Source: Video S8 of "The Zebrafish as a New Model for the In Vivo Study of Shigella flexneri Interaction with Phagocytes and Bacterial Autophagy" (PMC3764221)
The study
The authors inject the human gut bacterium Shigella flexneri into living, anaesthetised zebrafish larvae (generally 3 days old), film how host cells and bacteria interact, and test what autophagy, a process that delivers cell contents to the lysosome, does in the infection.

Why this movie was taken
It is the live-imaging companion to images of fixed larvae stained for GFP-Lc3 and bacteria. The larva is transgenic for GFP-Lc3 (green), a marker widely used to define autophagosomes; the bacteria express DsRed (red) and were injected subcutaneously. The strain is presumably wild-type M90T, but the caption does not say so; the exact body region and dose are not given either. Single panel, confocal, maximum projection of 7 planes 2 µm apart, one frame per min for about 2 h 50 min. The printed clock (h:min) starts at 00:00, which is 3 h 10 min after infection. White arrows and white outlines were added by the authors to point out single GFP-Lc3-positive leukocytes. Scale bar 20 µm.

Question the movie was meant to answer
How is the GFP-Lc3 signal distributed relative to the bacteria in host cells of a living larva, and does this change over time or differ between cells?

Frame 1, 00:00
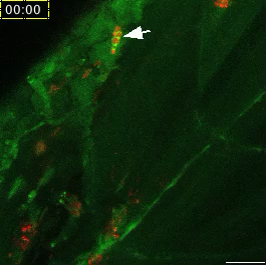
In this larva, leukocytes have taken up subcutaneously injected Shigella amid skin and probably trunk muscle, whose dark blocks are separated by thin, oblique GFP-Lc3-bright lines resembling myosepta. Lc3 normally lies diffuse in the cytosol; when autophagy starts it is attached to lipid on a growing membrane, which closes around its cargo and fuses with lysosomes. In cultured cells, Shigella breaks out of its phagosome into the cytosol, where autophagy can capture it, although the bacterium also has ways to avoid this. The movie asks which infected cells recruit Lc3 to the bacteria, and whether this recruitment lasts.

By 3 h 10 min after infection, host cells already differ. In the arrowed leukocyte, GFP-Lc3 is concentrated around and between several rounded DsRed-containing bodies, in a row about 14 µm long, well above the diffuse signal of the surrounding tissue. Other DsRed clusters deeper in the tissue have little Lc3 on them, and one has Lc3 puncta beside it rather than around it. The rimmed bodies are probably bacteria-containing autophagosomes, but Lc3 added directly to phagosomes would look similar, and a projection cannot prove enclosure. Nor does DsRed show whether the bacteria are alive, since it can persist after they die.

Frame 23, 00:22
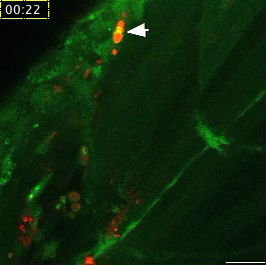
Infected leukocytes carry their bacteria through the tissue, so their Lc3-bearing compartments travel with them. The row of Lc3-rimmed bodies from the first arrowed cell shuttles along the muscle edge in steps of about 2–11 µm per minute: it lies about 17 µm from its start by 00:04, falls back at 00:05 and is gone by 00:06. The leukocyte arrowed at 00:22 holds much brighter, larger DsRed bodies, with Lc3 overlapping only part of them, so it is probably a different cell rather than the first one maturing.

Lc3 recruitment is also selective within a single cell. Beside the muscle block, a DsRed-packed leukocyte already carries a compact Lc3 ring at 00:01. It, or a similar cell, comes and goes until 00:20, showing two small rings, side by side at 00:11 and well apart from 00:16, while most of its DsRed stays unlabelled. The rings' centres show little DsRed, so they could enclose degraded bacteria or other cargo.

Several DsRed clusters in the skin stay put and gain no lasting Lc3. At the base of the myoseptum, a compact, bright DsRed body replaces fainter DsRed by 00:12, too abruptly for growth, so arrival of a carrier cell is likelier. A branched, Lc3-bright cell without visible DsRed, probably a passing leukocyte, appears at the myoseptal junction from 00:19.

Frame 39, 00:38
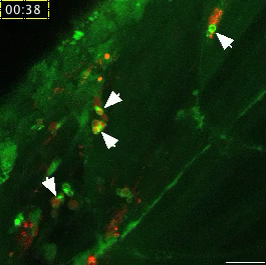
Infected leukocytes now keep their Lc3-marked compartments while they crawl, which argues against a brief flash of recruitment, though Lc3 still covers only part of each cell's bacterial load. The bright leukocyte from 00:22 rounds up against the muscle edge by 00:28. Its crowded DsRed then resolves into separate bodies, either because the cell spreads or because a second leukocyte overlaps it. From 00:33 to 00:38 a mixed Lc3/DsRed cluster travels about 30 µm along that edge, roughly 6 µm/min, apparently overtaking a smaller arrowed cell. Small, intense DsRed bodies with little Lc3 stay behind, perhaps shed or held by another cell.

Along the muscle boundary, a DsRed-packed leukocyte, probably the earlier one returning, shows one or two adjacent Lc3 rings from 00:25 to 00:30 and again at 00:38, still with little DsRed inside. At 00:30 one of its larger DsRed bodies also has a very faint Lc3 outline, so targeting of its bacteria may be weak rather than absent. The stationary DsRed clusters remain largely unlabelled. The branched cell has withdrawn up the septum and thinned, consistent with a motile leukocyte.

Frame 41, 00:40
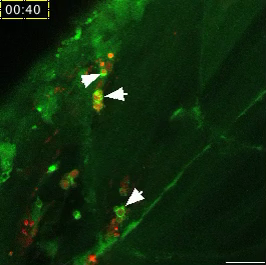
Infected leukocytes move in bursts, and their Lc3-marked compartments survive the movement. Along the muscle edge, the larger mixed cluster pauses until 00:39, then shifts about 16 µm in a minute and stretches into a column, its Lc3 still rimming crowded DsRed bodies. It has reversed its earlier direction and follows the smaller arrowed cell, which made a similar jump a minute before. One of the small DsRed bodies I described as left behind now shifts about 6 µm the same way, so a cell is probably carrying it.

The leukocyte beside the muscle boundary leaves the field after 00:39, its Lc3 ring still at the rear. Near the myoseptum, another leukocyte brings Lc3-lined compartments alongside the stationary DsRed cluster; at 00:40 one resolves as a ring about 5 µm wide with DsRed inside, unlike the earlier, emptier rings. This supports bacterial cargo, though rotation of the cell could have exposed an existing ring. The neighbouring cluster remains largely unlabelled.

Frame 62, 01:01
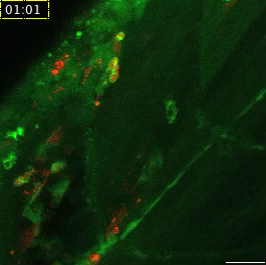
Leukocytes keep redistributing bacteria, and Lc3 continues to follow particular compartments rather than spreading to neighbouring bacteria. Near the myoseptum, the leukocyte with Lc3-ringed bodies overlaps the stationary DsRed cluster until about 00:50, and its rings are gone by 00:52. The cluster stays behind with little Lc3, so proximity to an Lc3-positive cell did not change it.

A DsRed-packed leukocyte, probably the one seen before, returns beside the muscle block. At 00:48–00:49 its small, bright, DsRed-poor ring sits next to a larger DsRed body with only a thin, broken Lc3 rim, and at 00:56 brighter Lc3 lies against a DsRed body. One cell thus seems to hold compartments at different stages, or of different kinds.

Along the muscle edge, mixed clusters shuttle both ways over about 30 µm, still partly Lc3-rimmed at 01:01. One small DsRed body stays there from 00:44 as they pass, so it was probably shed or is held by a less motile cell.

In the skin, DsRed bodies with little Lc3 gather from 00:54, too quickly for bacterial growth alone; arrival of infected cells is likelier. By 01:01 the deeper DsRed cluster has dispersed as Lc3-positive leukocytes crowd in, perhaps moving or ingesting it. Over the muscle, Lc3-bright cells without visible DsRed spread, thin and compact within minutes, consistent with patrolling leukocytes.

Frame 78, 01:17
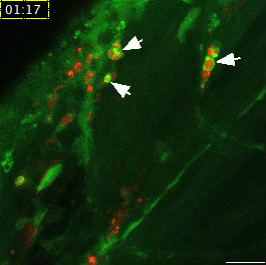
Individual leukocytes now differ clearly in where they put Lc3. A DsRed-packed leukocyte enters along the boundary between muscle blocks by 01:09 and carries an Lc3 ring about 5–6 µm wide, filled with DsRed, with smaller, weaker Lc3 rims on neighbouring bodies by 01:12. The ring survives a jump of about 18 µm between 01:13 and 01:14, a retreat of about 7 µm by 01:16 and a new advance by 01:17. A tapering trail of poorly labelled DsRed bodies then lies ahead of the ring, which had been at the cell's front at 01:14, so the cell has probably extended and reshuffled its cargo. This favours bacteria inside a stable, selectively marked compartment, though the ring could still be an Lc3-coated phagosome.

By contrast, the leukocyte outlined at 01:09 has diffuse Lc3 around its DsRed and no ring, so it probably carries bacteria without targeting them. Along the skin-side muscle edge, Lc3-rimmed clusters come and go, making cell identity uncertain; a small, bright Lc3-ringed body is carried there from 01:10. The two DsRed clusters beside the myoseptum barely change, so lack of Lc3 can persist too.

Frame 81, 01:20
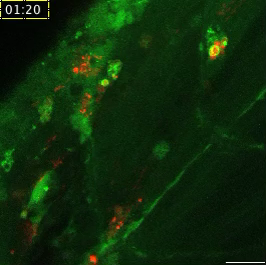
The DsRed-packed leukocyte at the muscle-block boundary has reversed, and its Lc3-marked compartment withstands the change of shape. By 01:18 the cell has begun to pull in its tapering extension, and by 01:20 the ring, still about 6 µm wide and filled with DsRed, has moved back roughly 7 µm. The poorly labelled bodies from the trail are drawn in around it, which supports their being cargo of the same cell, yet they gain no clear Lc3. Smaller rims do persist on bodies at the cell's other end, so the cell holds several targeted compartments beside untargeted ones. Sharing a cell with a targeted compartment is evidently not enough to attract Lc3. A vacuolated, Lc3-bright region with little DsRed now abuts this cell; it could be part of it or a second leukocyte.

At the skin-side muscle edge, the upper arrowed cluster stretches by 01:18, and an Lc3-bright, vacuolated body with little DsRed occupies its place by 01:19. This is too quick to read as digestion; cell movement or overlap is likelier. The small Lc3-ringed body below it persists. The myoseptal clusters remain largely unlabelled.

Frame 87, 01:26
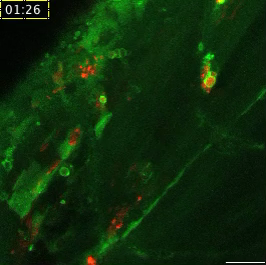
The DsRed-packed leukocyte at the muscle-block boundary makes one quick advance, then lingers, and its Lc3 ring survives. The ring, about 6 µm wide and filled with DsRed, travels roughly 14 µm toward the myoseptal junction by 01:21, as the cell elongates, then hovers there. Smaller Lc3 rims stay beside it, so targeting of several compartments in one cell is maintained. The vacuolated Lc3-bright region falls behind with a clear gap by 01:25, so it was probably a second leukocyte.

A leukocyte with diffuse Lc3 carries DsRed about 18 µm along the skin side, bacteria at its rear and still unringed. It moves actively, so lack of targeting does not imply a dying cell.

At the muscle edge, an Lc3-bright cell without DsRed squeezes past the vacuolated body, which by 01:26 has unfolded into a row of faint, DsRed-poor rings. The small ringed body below them persists. The myoseptal clusters remain largely unlabelled.

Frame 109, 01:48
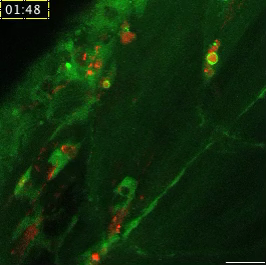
A targeted compartment proves long-lived: the DsRed-packed leukocyte beside the muscle block still carries its Lc3 ring, about 6 µm wide and DsRed-filled, nearly 40 min after 01:09. The cell patrols rather than settles. It retreats about 18 µm from the myoseptal junction between 01:30 and 01:33 and a further 15 µm by 01:39, returns, backs off again by 01:46, then comes about 21 µm forward by 01:48, stringing weakly labelled bodies out on both sides of the ring. If lysosomes have fused with it, DsRed has outlasted that; alternatively, maturation is slow or blocked. A second leukocyte, with diffuse Lc3 and one compact Lc3/DsRed body, approaches this cell from 01:27 and meets it at 01:31, but the two show no visible exchange.

The small ringed body at the muscle edge moves about 8 µm by 01:30, another 12 µm by 01:39 and most of the way back by 01:41, also intact.

The skin-side leukocyte with diffuse Lc3, if it is one cell throughout, elongates and then shortens by 01:48 with DsRed at both ends, still unringed, while a separate DsRed-poor Lc3 ring roams past it from 01:42. Near the myoseptum, Lc3-bright, DsRed-poor cells come and go; by 01:44 one with a large dark vacuole abuts the DsRed cluster, which stays unlabelled. A vacuole can therefore form, or be carried, without Lc3 concentrating clearly on its membrane.

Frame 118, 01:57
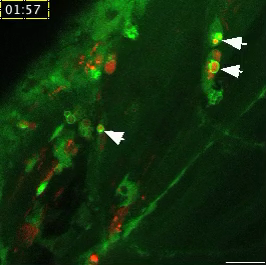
The Lc3-ringed compartments prove to be deformable cargo in motile cells. In the DsRed-packed leukocyte beside the muscle block, the ring becomes oval at 01:51–01:52, then rounds up as it shuttles roughly 8–13 µm, still filled with DsRed. The coated membrane is probably squeezed as the cell moves. The small ringed body at the muscle edge travels about 16 µm from 01:54 to 01:56 with weakly labelled DsRed alongside, so a leukocyte is probably carrying it. In the same place, a large, intense DsRed mass slides down against the ringed body by 01:54 with only a trace of Lc3 at one end, so strongly and barely targeted bacteria pass within micrometres of each other.

Cells also crowd past one another without visibly sharing label. A vacuolated, DsRed-poor cell seems to slip past the large ring by 01:56, then another leukocyte arrives with bright Lc3 on DsRed bodies.

On the skin side, Lc3 rings with DsRed appear from 01:51, and DsRed-poor ones by 01:57. They arrive too fast to show bacteria being digested in place. The diffuse-Lc3 leukocyte and the myoseptal DsRed cluster remain unringed.

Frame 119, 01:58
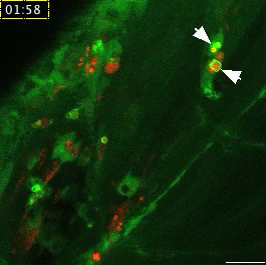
Two infected leukocytes beside the muscle block are probably closing up without exchanging their Lc3-marked cargo. The pair of bright Lc3 bodies, one with DsRed at its core, slides about 4–5 µm toward the large ring, while the ring shifts only about 1 µm and stays DsRed-filled. The weakly labelled DsRed body now between them gains no clear Lc3 coat. One elongated cell drawing its contents together would look similar, as the diffuse Lc3 is nearly continuous here.

At the far end of this column, the vacuolated, DsRed-poor Lc3 region flattens from a rounded cluster into a hook within the minute. That is too fast for digestion, so a crawling or bending cell is likelier.

At the muscle edge, the small ringed body moves another 6 µm with its weakly labelled DsRed alongside, supporting transport within one cell. The skin-side leukocyte with diffuse Lc3 and the myoseptal DsRed cluster remain unringed, so the differences between cells persist.

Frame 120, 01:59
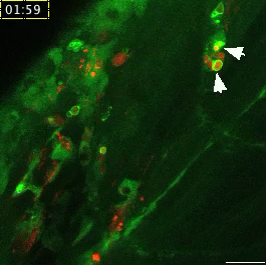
The DsRed-packed leukocyte beside the muscle block appears to compact around its cargo, and its Lc3 ring stays put. Weakly labelled DsRed bodies now crowd one side of the ring, still without comparable coats. The ring and the bright Lc3 pair each shift only 1–2 µm, and the gap between them does not narrow, so the closing-up I described at 01:58 did not continue.

The hooked, vacuolated Lc3 region and the diffuse Lc3 leading to it disappear, clearing about 14 µm below the ring within the minute. A separate leukocyte probably left or moved out of depth, though retraction of a single cell's tail is possible. Another Lc3-rimmed body with some DsRed appears farther up the column; whether it is the same cell is unclear.

At the muscle edge, the small ringed body travels 5 µm more, its DsRed companions keeping pace. The skin-side diffuse-Lc3 leukocyte changes shape and shifts its bacteria toward one end, still without a ring.

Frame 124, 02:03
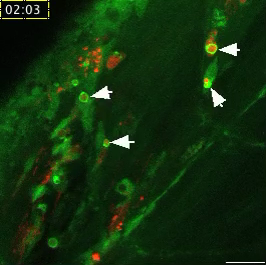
Two leukocytes had been overlapping beside the muscle block, and one crawls past the other without any sign that they exchange Lc3-marked cargo. The bright Lc3 pair, one with DsRed, draws level with the large ring by 02:01, jumps about 10 µm past it by 02:02 and takes its diffuse Lc3 along, leaving a clear gap by 02:03. This makes the single elongated cell I considered at 01:58 unlikely. The ring stays DsRed-filled and moves about 9 µm the other way with its weakly labelled companions. Little diffuse Lc3 surrounds it, so its coat stands out; a lower reporter level or a depleted cytosolic pool could explain this.

At the muscle edge, the small ringed body reverses, and a spindle-shaped, Lc3-diffuse cell now outlines it and its DsRed companion, supporting transport by one leukocyte. A similar cell carries the arrowed, DsRed-containing skin-side ring, which has moved about 8 µm intact. The myoseptal clusters remain largely unlabelled.

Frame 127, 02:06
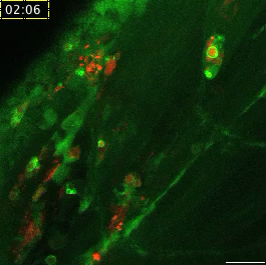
Infected leukocytes converge again beside the muscle block, with no visible sharing of Lc3 label. The bright Lc3 body nears the large ring from 02:05 and the ring drops back by 02:06, narrowing their separation from about 17 to 11 µm. With another Lc3-bright cell probably joining from the far side, they now resemble one oval cell, but their earlier separation favours overlap. The large ring stays DsRed-filled, and its weakly labelled companions gain no clear coat.

At the muscle edge, the small ringed body and its DsRed companion travel about 10 µm by 02:05, then return most of the way within a minute. The Lc3-diffuse spindle does not follow, so I was probably wrong to call it the carrier. The skin-side ring likewise leaves its elongated cell alongside a smaller ring, then neither can be confidently traced.

Near the myoseptum, faintly rimmed DsRed bodies replace the large vacuole by 02:06, suggesting cell movement; the neighbouring cluster remains unlabelled.

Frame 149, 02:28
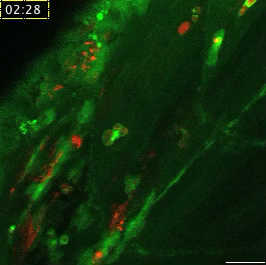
The two arrowed leukocytes beside the muscle block separate, each keeping its own Lc3 pattern, which supports overlap without visible sharing. The large ring drops about 17 µm by 02:10, then climbs roughly 32 µm by 02:17, still DsRed-filled. It is out of sight from 02:18 to 02:23, but a matching ring appears farther along at 02:24, slips out at the field edge by 02:27 and is back at the edge at 02:28. If it is the same one, the compartment has lasted about 80 min without visible clearance of DsRed. The other cell elongates to about 18 µm, with diffuse Lc3 and one compact Lc3/DsRed body.

At the skin-side muscle edge, an intense DsRed clump leaves the larger cluster and travels about 29 µm from 02:10 to 02:28, slowly but steadily, without gaining a clear Lc3 coat. A leukocyte is probably carrying untargeted bacteria. By 02:28 another cell over the muscle concentrates Lc3 between weakly DsRed-labelled, vacuole-like bodies, so Lc3 can also gather without ringing each one evenly. The myoseptal clusters remain largely unlabelled.

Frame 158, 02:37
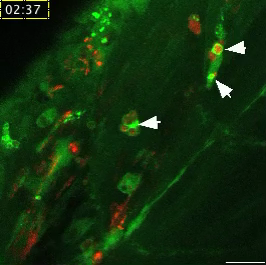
The leukocyte with the large Lc3 ring comes back from the field edge, so its marked compartment has probably lasted nearly 90 min. The ring, still about 6 µm wide and DsRed-filled, travels roughly 30 µm by 02:34, then largely stays put. It overlaps the diffuse-Lc3 leukocyte from 02:30. By 02:37 that cell's compact Lc3/DsRed body lies about 14 µm from the ring, again without visible exchange. Weakly labelled DsRed bodies beside the ring still lack comparable coats.

The third arrowed cell, over the muscle, changes shape repeatedly but keeps Lc3 concentrated between its weakly DsRed-labelled bodies. This could be clustered small autophagosomes or shared coated membrane, which the projection cannot separate.

Nearby, an intense DsRed body moves about 15 µm and partly back without gaining a full coat, so transport continues without targeting. In the skin, scattered Lc3 puncta appear between 02:36 and 02:37, so fast that cell arrival or spreading is likelier than new autophagosomes. The myoseptal DsRed cluster remains largely unlabelled.

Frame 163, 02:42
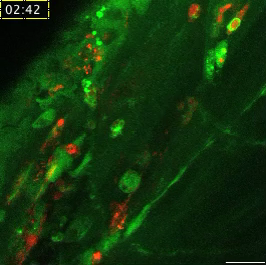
The large Lc3 ring still travels with its leukocyte, and the neighbouring leukocyte proves to have less tightly associated cargo than I described. The ring moves forward, slips back, then jumps about 9 µm between 02:41 and 02:42, becoming oval but staying DsRed-filled. Elongated DsRed bodies with little Lc3 lie beside it. As the cells separate, the second leukocyte's "compact Lc3/DsRed body" resolves into a bright Lc3 body and a DsRed-bearing one about 5 µm apart, so they may only have been touching or overlapping. A granular, Lc3-positive cell without visible DsRed arrives alongside by 02:41.

In the skin, the Lc3 puncta move as a group past DsRed bodies, about 23 µm from 02:38 to 02:42. This supports a crawling cell, and the bodies it leaves behind gain no coat.

The third arrowed cell's Lc3 fades at 02:39–02:40 and reappears compactly by 02:42. Movement in depth or replacement by another cell is likelier than rapid disassembly and reassembly. The myoseptal DsRed cluster remains largely unlabelled.

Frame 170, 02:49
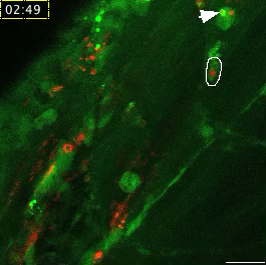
Beside the muscle block, neighbouring leukocytes still differ in Lc3 targeting. The large ring, still DsRed-filled, reaches the field edge by 02:44, so its fate is unknown after about 95 min, if it was one compartment throughout. The arrowed leukocyte rounds up by 02:49 with a bright Lc3 body, overlapping some DsRed, about 4 µm from a second DsRed body. This pairing fits two compartments in one cell, only one strongly Lc3-positive. The outlined neighbour, in view from 02:46, holds DsRed amid weak, diffuse Lc3, without a ring.

In the skin, a granular Lc3-bright cell sweeps past DsRed bodies, leaving no coat behind. At the muscle edge, DsRed surrounds a dark centre without a matching Lc3 ring, probably bacteria packed around a vacuole.

Over the muscle, an intense DsRed body travels about 28 µm by 02:44, is lost from view, and a similar one is back near the start by 02:47, with only small Lc3 puncta at its tip. The third cell's bright Lc3 weakens at 02:46 and is bright again at 02:48, so the dip is a passing effect of movement or depth rather than disassembly. The myoseptal DsRed cluster remains largely unlabelled.

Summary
Leukocytes in this larva carry Shigella through skin and along muscle, and Lc3 gathers compartment by compartment within each cell. In autophagy, Lc3 is anchored to membrane that encloses cargo for delivery to lysosomes. By 00:00, 3 h 10 min after infection, one leukocyte already holds Lc3-rimmed, DsRed-containing bodies while nearby clusters have little Lc3. Infected cells then crawl, pause, reverse and overlap, without visible exchange of marked cargo. Beside the muscle block, a DsRed-packed leukocyte comes and goes from 00:01 with small, DsRed-poor Lc3 rings, and at 00:48 it also has a faintly rimmed DsRed body. From 01:09 a DsRed-packed leukocyte there, possibly the same one, carries a bright Lc3 ring about 6 µm wide. The ring deforms and travels with the cell and stays DsRed-filled until it leaves the field at 02:44, about 95 min if it was one compartment throughout. Other leukocytes keep Lc3 diffuse around their bacteria, as in the cell outlined at 02:49. Beside the myoseptum, DsRed clusters, one of them arriving only by 00:12, remain largely unlabelled. Because cells were already infected and kept moving in and out, I saw neither a ring form from the start nor a proven clearance.

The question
The movie answers partly. Lc3 distribution clearly differs between cells: it rims DsRed-containing bodies at 00:00, 01:01, 01:57 and 02:06, but is weak and diffuse around DsRed in the leukocytes outlined at 01:09 and 02:49. It also differs within a cell, where the large ring lies beside bodies without comparable coats (01:57). Change over time is less clear. From 01:21 to 02:17 the large ring's Lc3 rises by no more than about 15% and the DsRed inside it stays within about 10%, so the marked compartment is essentially stable. A faint rim at 00:48 and a strong ring at 01:09 hint at earlier gain, but the cell was out of view between. By comparison, in the same study's movie of Mycobacterium marinum, one arrowed leukocyte nearly doubles its Lc3 over the bacteria in about 80 min while outlined neighbours change less. Most other apparent gains and losses here fit cell traffic or depth. The projection cannot prove enclosure, and Lc3 alone cannot separate autophagosomes from Lc3-coated phagosomes or show bacterial death.

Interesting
1. The large Lc3 ring is much wider than one bacterium, so it probably holds several. It could be an Lc3-coated phagosome or a fused autophagic compartment with slow or blocked maturation. In zebrafish infected with Salmonella, Lc3 rings around bacterial clusters depend on Rubicon, and the initial response does not need Atg13 (PMC6688089). I am fairly sure the ring persists, unsure of its identity. Depleting Rubicon versus Atg13, plus a lysosomal dye, acid-sensitive bacterial reporter and correlative electron microscopy, would help separate these.

2. The myoseptal DsRed clusters, once there, stay put and unlabelled while Lc3-bright leukocytes pass. Bacteria there may be extracellular, in another cell type or in dead cells, or may avoid autophagy. Persistence is clear; the cause is a guess. Macrophage, neutrophil and membrane reporters, with a bacterial viability reporter, would test it.

3. Some Lc3 rings contain little DsRed (00:07, 00:38, 01:46, 01:57), while DsRed surrounds a dark centre without a matching Lc3 ring at 02:49. The former may hold digested bacteria or other cargo, the latter an uncoated vacuole. Confidence is low. Faster volumetric imaging with single-cell tracking, uninfected controls and a second bacterial marker would tell.

